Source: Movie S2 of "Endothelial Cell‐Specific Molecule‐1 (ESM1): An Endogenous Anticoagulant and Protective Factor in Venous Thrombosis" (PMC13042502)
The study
ESM1 is a proteoglycan secreted by endothelial cells that carries a dermatan sulfate chain. The authors use zebrafish and mice lacking the gene, patient blood samples and biochemical assays to ask what ESM1 does in blood vessels and in coagulation.

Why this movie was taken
It belongs to a set of three (Movies S1–S3) cited where blood flow is compared between control and esm1-mutant embryos. The printed label reads "esm1 ntu28 48 hpf": a living embryo at 48 hours post-fertilization of the ntu28 line, a CRISPR/Cas9 allele with a 55-bp deletion in exon 2 that causes a frameshift and premature stop. The name is used in the paper for homozygotes. Single panel, apparently transmitted light; no fluorescent marker is stated. The origin of the reddish colour is not stated. Red arrows were added by the authors; no legend explains them. Frame interval, playback speed and scale are not given.

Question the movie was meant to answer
How do blood cells move through the vessels of an embryo lacking Esm1 at 48 hpf, and does this vary with position?

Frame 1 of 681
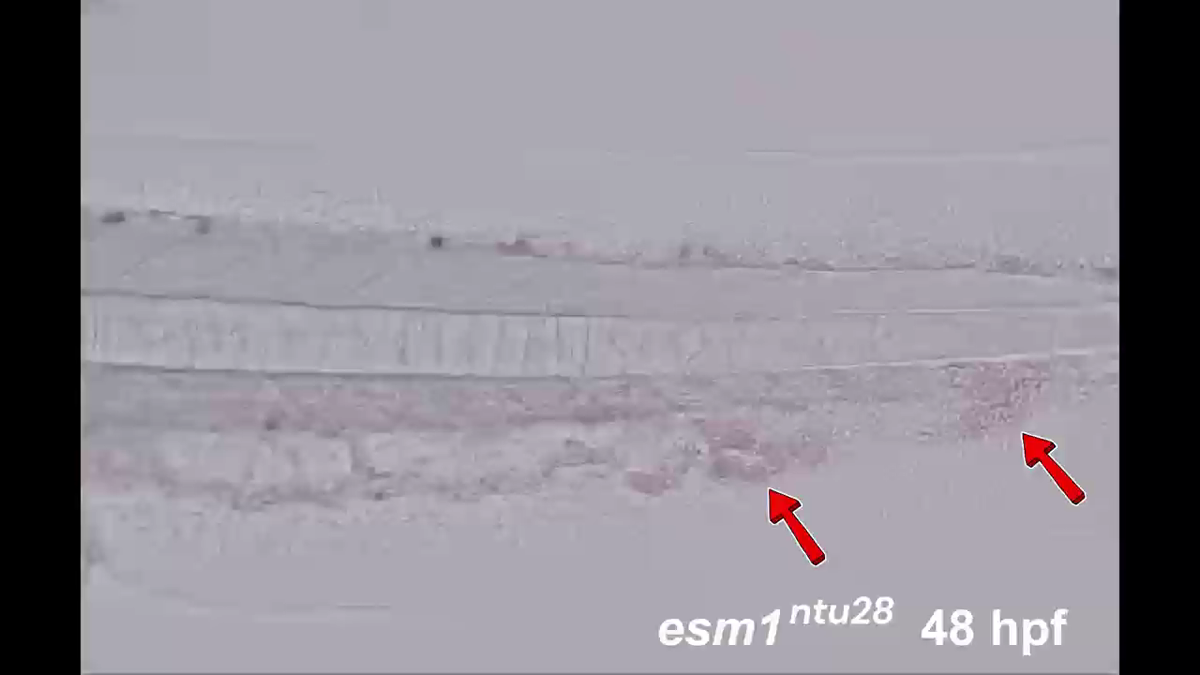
This is the tail of a living two-day-old esm1-mutant zebrafish embryo. The neural tube lies above the notochord, whose large vacuolated cells form the ladder-like rod, and the axial vessels run below it. Normally at this stage the heart drives erythrocytes toward the tail tip through the caudal artery, just under the notochord. They turn back near the tip into the caudal vein and its ventral plexus, a honeycomb of channels that also houses blood-forming cells. Endothelial cells line this circuit and would normally be a source of secreted Esm1. Dermatan sulfate chains can, in other systems, help heparin cofactor II inhibit thrombin (PMC7008404), so losing Esm1 could plausibly affect clotting as well as the vessel wall. The movie asks whether blood cells still travel the whole circuit.

Erythrocytes probably account for the tinted material, through haemoglobin, although a stain is not excluded. A faint tint covers a band beneath the notochord, where the caudal artery and the tissue just ventral to it lie, and appears concentrated at the two arrowed sites: the posterior plexus and a separate, dense patch nearer the tail tip, with a paler stretch between. This could mean pooling, a clot, leakage or simply packed cells in a wide channel; one still frame cannot show whether they are moving.

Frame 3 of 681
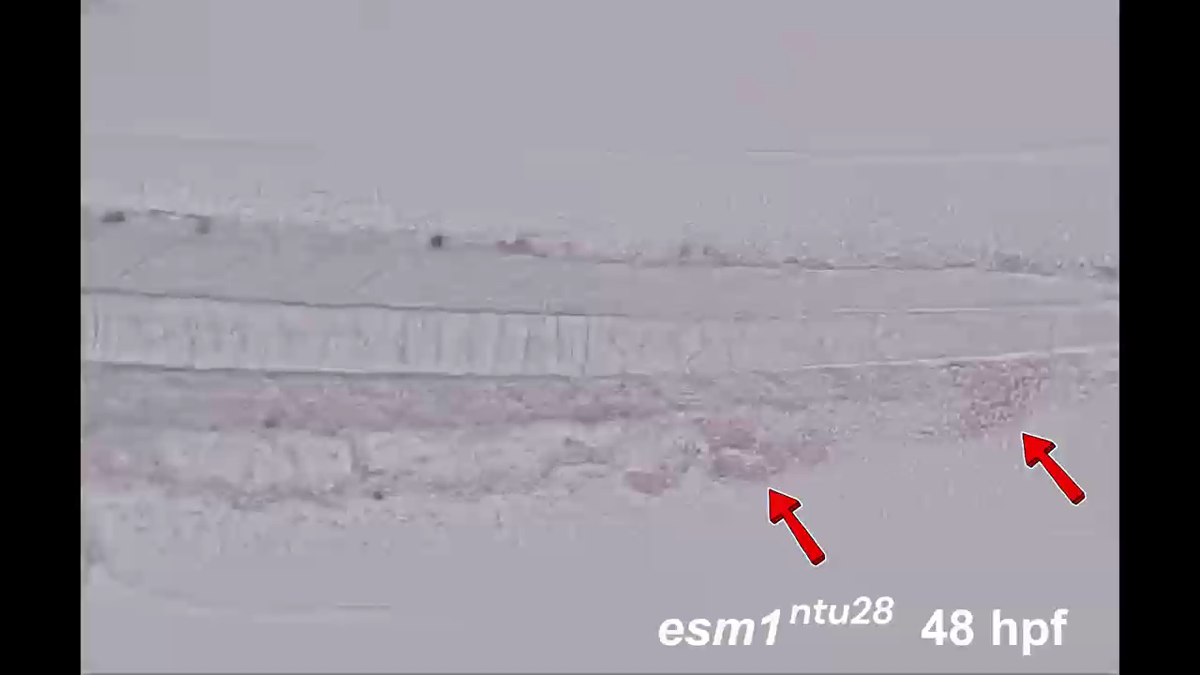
Blood in the ventral vein nearer the trunk may already be moving: its fine texture shifts trunkward, the normal venous direction, by well under a cell's width. These opening frames are soft, so this is only a hint, and the artery under the notochord shows no resolvable shift over so short an interval.

The cells in both arrowed accumulations, and in a small tinted cluster just trunkward of the posterior plexus, keep their outlines and positions, as does the paler stretch between the two sites. This fits cells that are held in place but does not establish it over so few frames; clotting, pooling and leakage remain open. A small tinted patch above the neural tube also stays put. It lies where the dorsal longitudinal vessel runs and could be blood cells there, though pigment or unstable video colour is possible.

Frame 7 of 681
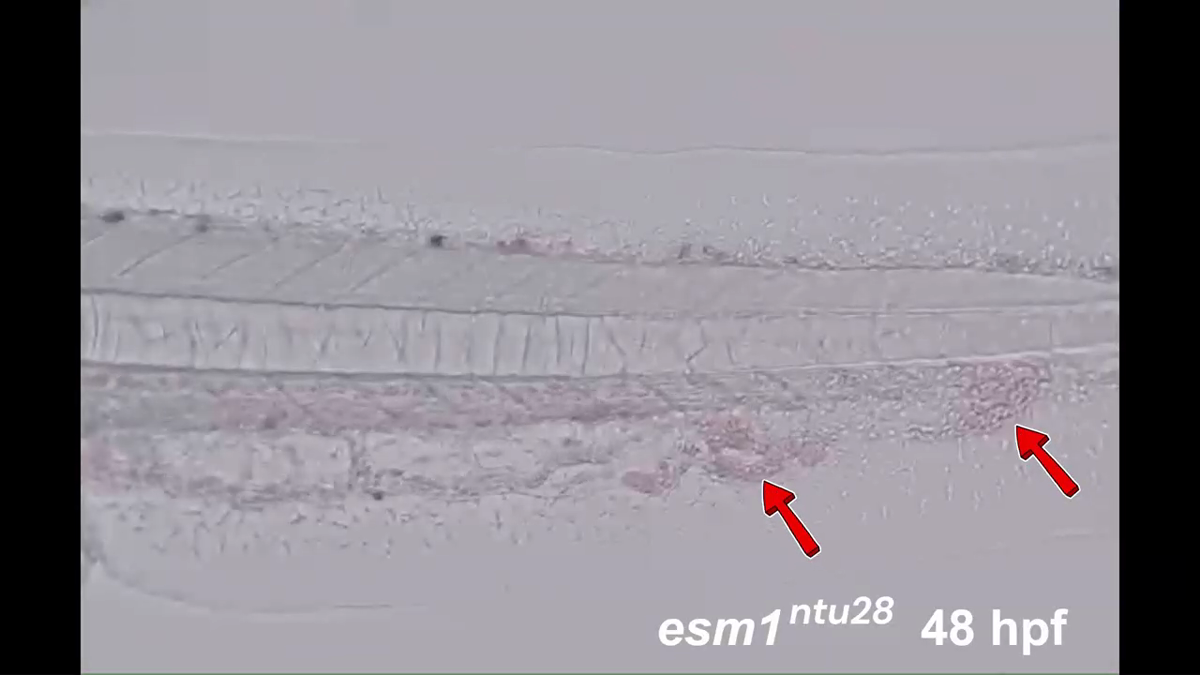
Blood is circulating in this tail while the arrowed cells stay put. Erythrocyte texture in the trunk-side caudal artery moves toward the tail tip, and texture in the ventral vein moves back toward the trunk, by roughly a cell's width in the last two frames of this interval. Blood is therefore travelling both the outward and return limbs, in the normal directions.

The accumulations in the posterior plexus and near the tail tip do not shift with this stream. The tail-tip patch now resolves into densely packed grains of about cell size, which favours discrete erythrocytes over a diffuse stain or free haemoglobin. It lies against the underside of the notochord, beside the place where arterial blood would normally turn back into the vein. Cells held beside moving blood suggest local lodging rather than a failed heart or general stasis, although a longer view is needed to tell a clot from slow pooling.

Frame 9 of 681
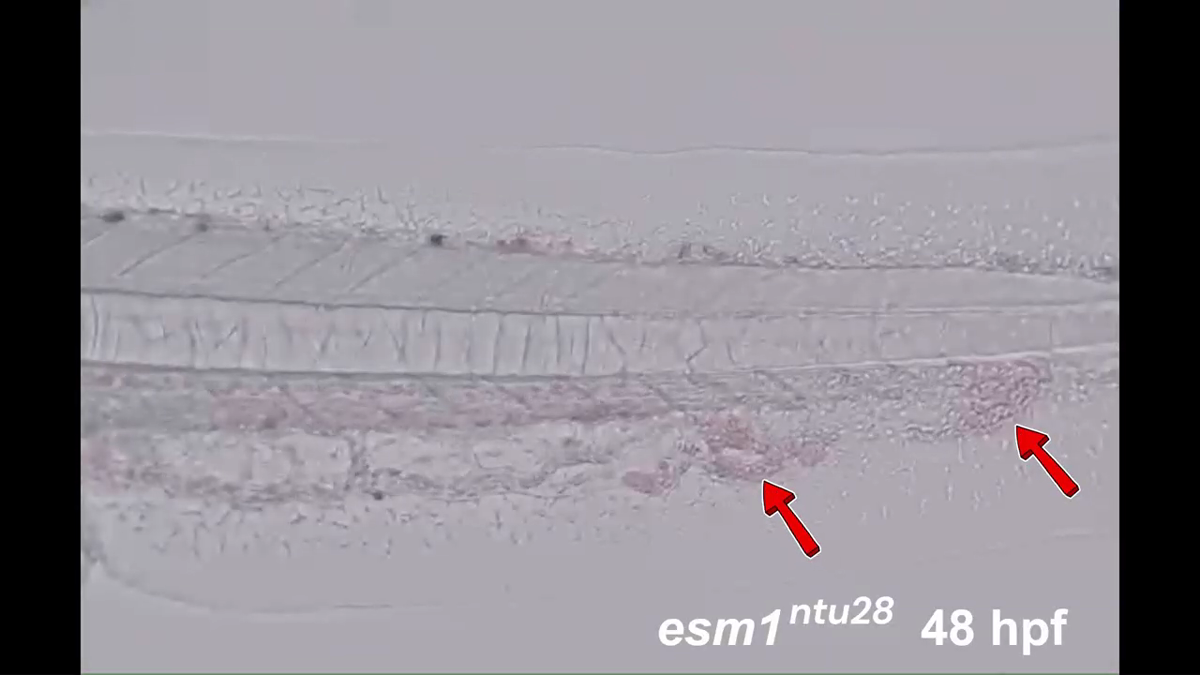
The caudal artery and ventral vein keep carrying blood in opposite directions. Arterial texture near the trunk advances toward the tail tip and venous texture returns toward the trunk, each by less than a cell's width over these two frames. The cells at both arrowed sites, and in the small cluster just trunkward of the posterior plexus, show no displacement.

Just beneath the artery, the tinted stretch with its abrupt front edge and small dark grains holds its place relative to the oblique muscle-segment boundaries. Much of it lies ventral to the moving stream, so its fixed pattern probably belongs to still tissue and compressed colour and says nothing about arterial flow. The contrast between a moving trunk-side circuit and stationary arrowed cells is the biological signal here. Pooling and clotting both remain possible at the arrowed sites.

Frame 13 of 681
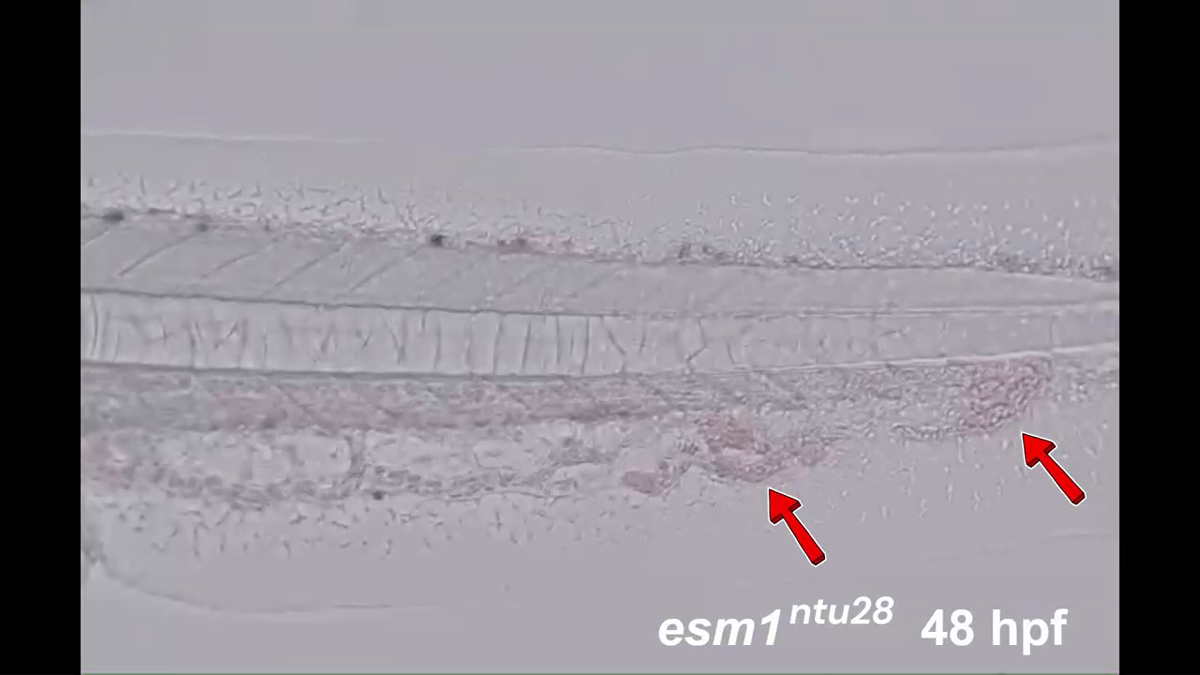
Venous blood continues to run trunkward through the ventral vein, shifting by about a cell's width every two frames. Arterial cells are too crowded, or move too far between frames, to match one by one here. The accumulations in the posterior plexus and near the tail tip keep their places and inner grain against the notochord and fin fold, as does the small cluster trunkward of the plexus. Only the authors' arrows shift, so their movement says nothing about flow.

The faint tint along the axial band now fades gradually toward the head. The still notochord changes colour over the same frames, so this is a video refresh rather than erythrocytes advancing or leaving. Flow past the arrowed sites and fixed cells within them already differ with position: blood moves in the open vessels and not in the two crowded patches. A clot, packed cells in a blind channel and leaked cells all remain possible explanations.

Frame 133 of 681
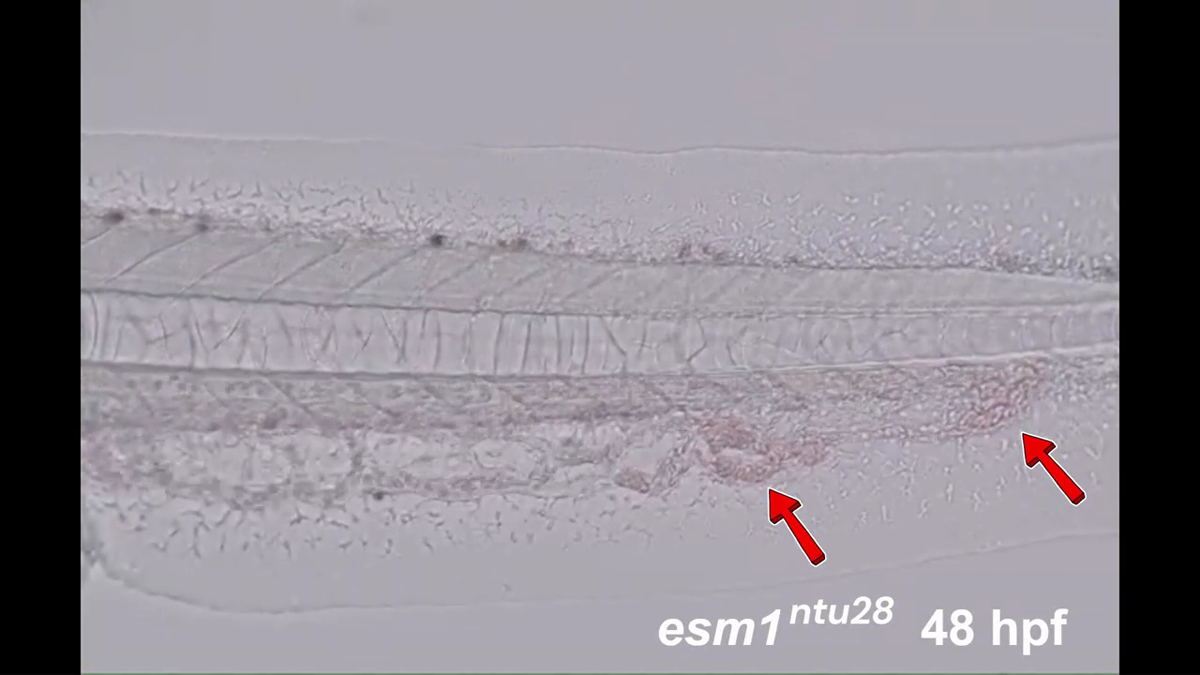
The mutant's tail has a working circulation that runs around stationary blood cells. Erythrocytes travel tailward in the caudal artery, round the turn near the tip, and back trunkward in a narrow ventral stream, covering one muscle segment in roughly 20 frames near the trunk and about half as fast nearer the tip. Intersegmental vessels carry passing cells too. The stream skirts the tip-ward and lower edges of the tail-tip patch, whose packed grains stay as fixed as the skin around them, so these cells are lodged rather than exchanging. Grains in the posterior plexus are nearly as fixed, just below the passing return stream.

The small cluster trunkward of the plexus sits in a side branch. It creeps trunkward far more slowly than the vein flows, while blood still streams through the branch immediately ahead of it. The axial band has paled and the stretch between the arrowed sites has gained tint, but the bloodless notochord also changed colour, so these shifts are not blood redistribution. Loss of tint above the neural tube is no better evidence.

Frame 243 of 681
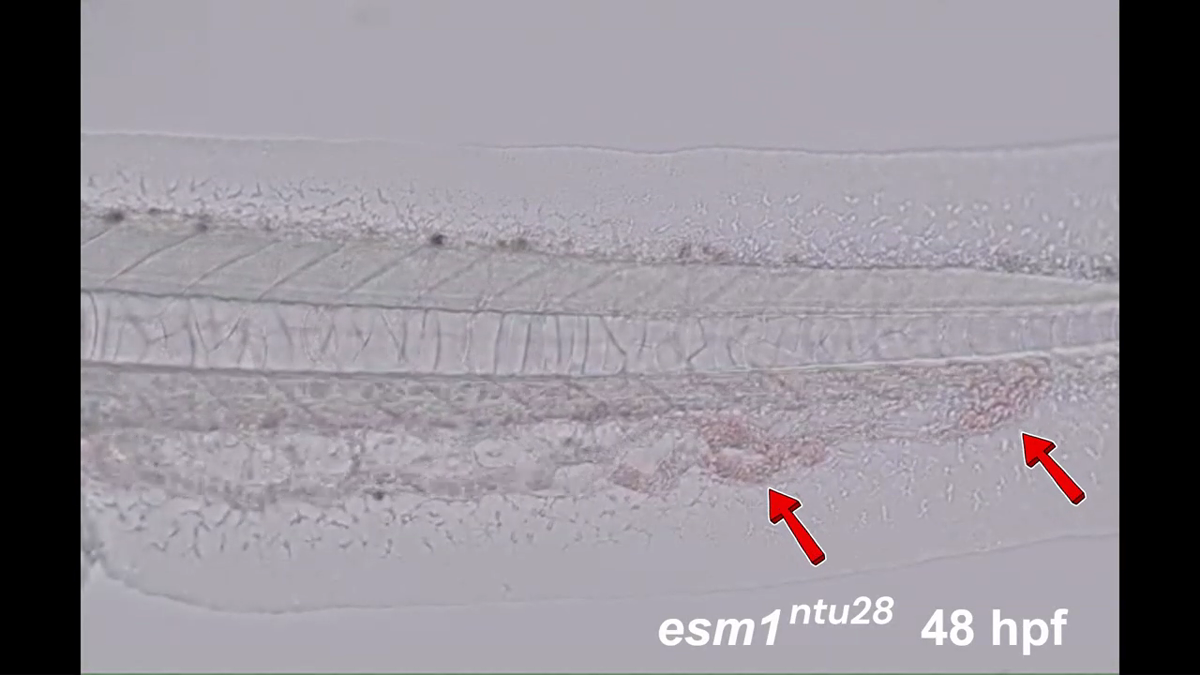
Circulation continues around cells that remain lodged at both arrowed sites. Blood keeps running tailward in the artery and trunkward in the ventral stream at much the same speed. The tail-tip grains still hold the same pattern as at frame 133, as firmly as the skin cells nearby, which fits a coherent aggregate or tightly wedged cells beside an open path. In the posterior plexus, tinted cells surround a pale, rounded island, as they would if they filled venous channels around a tissue pillar, and they shift only slightly. With no spread into the fin fold, this favours cells held inside vessels over leakage.

The cluster in the side branch creeps on trunkward, with loose grains from the plexus side following it. It moves more than fifty times more slowly than the main vein, while blood still passes quickly through the branch just ahead of it, fed by a short link from the main stream. One embryo thus shows free flow, creeping and lodging within a few cell widths.

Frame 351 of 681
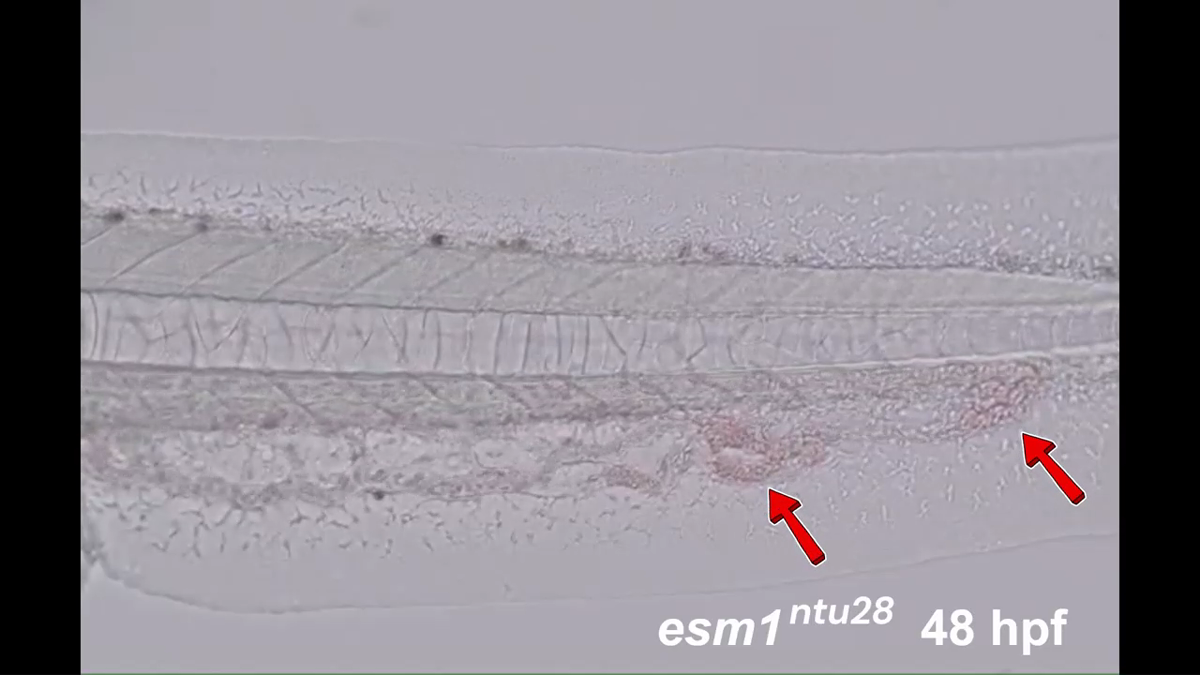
The cluster in the side branch breaks its slow creep. From about frame 290 its cells loosen, stretch out and move trunkward, and by about frame 330 the quick flow in the branch just ahead of it has almost ceased. The advancing cells have probably plugged the junction where a link from the main stream fed that branch. The main artery and ventral vein keep flowing without obvious slowing, so the obstruction is confined to one route and blood bypasses it.

The lowest channel toward the trunk carries a more tinted stretch at the same time. A few erythrocytes shed from the cluster could explain this, but blood there keeps streaming, so it has not pooled, and video colour may contribute. At the tail tip the grains stay locked in the same pattern while the stream passes their edge. In the posterior plexus, cells still surround the pale island. Mobile clumps and lodged ones therefore coexist, as expected if loose aggregates can travel before wedging.

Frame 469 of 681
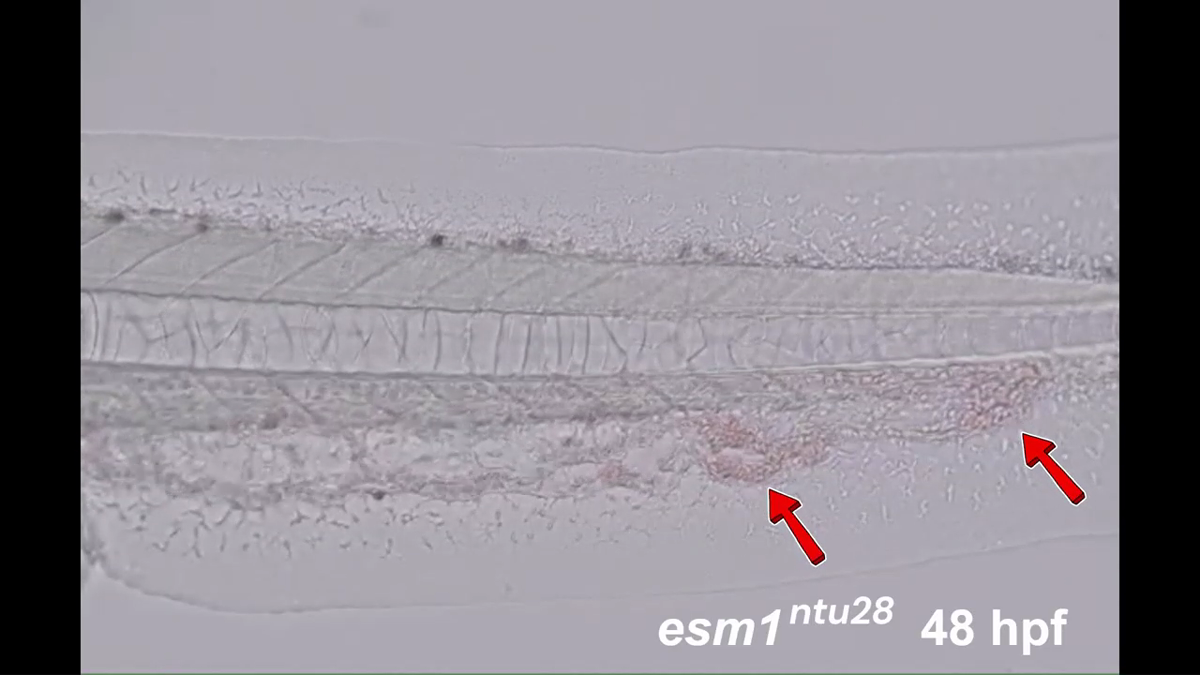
The side branch remains blocked while the main circuit runs on. Ahead of the cluster, cells hardly move, whereas behind it a few grains continue to creep trunkward from the plexus side and gather against it. The artery and ventral vein keep their direction and nearly their earlier speed, so blood has an open bypass.

The stretch beneath the notochord leading to the tail tip is somewhat more tinted, but arterial cells still stream through it and the return stream still leaves below, so cells have not backed up at the arterial turn. The tail-tip grains remain fixed. The posterior plexus cells keep their outline around the pale island, with slight rearrangement in the upper part nearest the passing stream, where moving blood may tug at loosely held cells. Part of the tint in the lowest trunkward channel fades without any visible stop in flow there. These are local obstructions beside open flow; whether fibrin, cell-to-cell adhesion or narrow channels hold the cells cannot be seen.

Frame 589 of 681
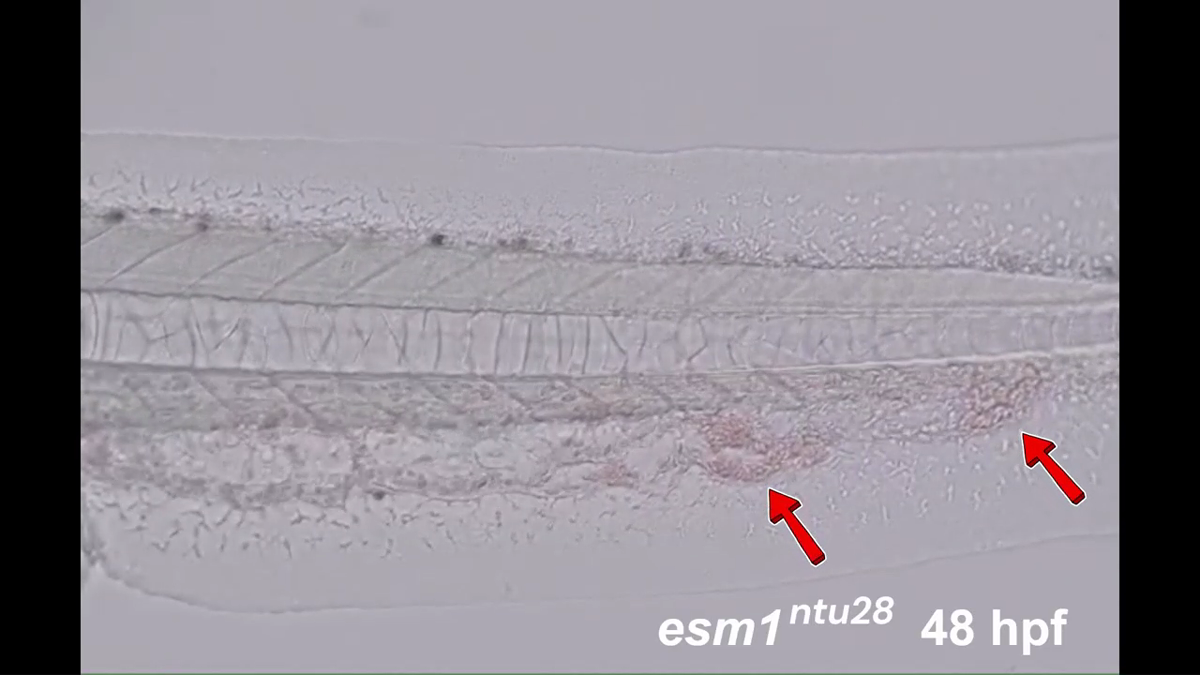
The blocked side branch begins to yield. For most of this interval its cells stay nearly motionless ahead of the cluster, but from about frame 570 those at the front edge move trunkward again, before fast flow has returned. The main artery, the turn and the ventral vein keep streaming throughout, so the obstruction never halts the circuit.

Within the tail-tip patch, the grains keep their arrangement much as the skin does, so these cells remain lodged while blood passes beside them. The posterior plexus cells keep their outline around the same pale island and have rearranged a little more than the tail-tip cells over the movie so far. This ranks the sites: firmly held at the tail tip, almost held in the plexus, and intermittently mobile in the side branch. The stretch leading to the tail tip varies in tint while its cells keep flowing, so that is no measure of filling. Adhesion, small clots and narrow channels all fit.

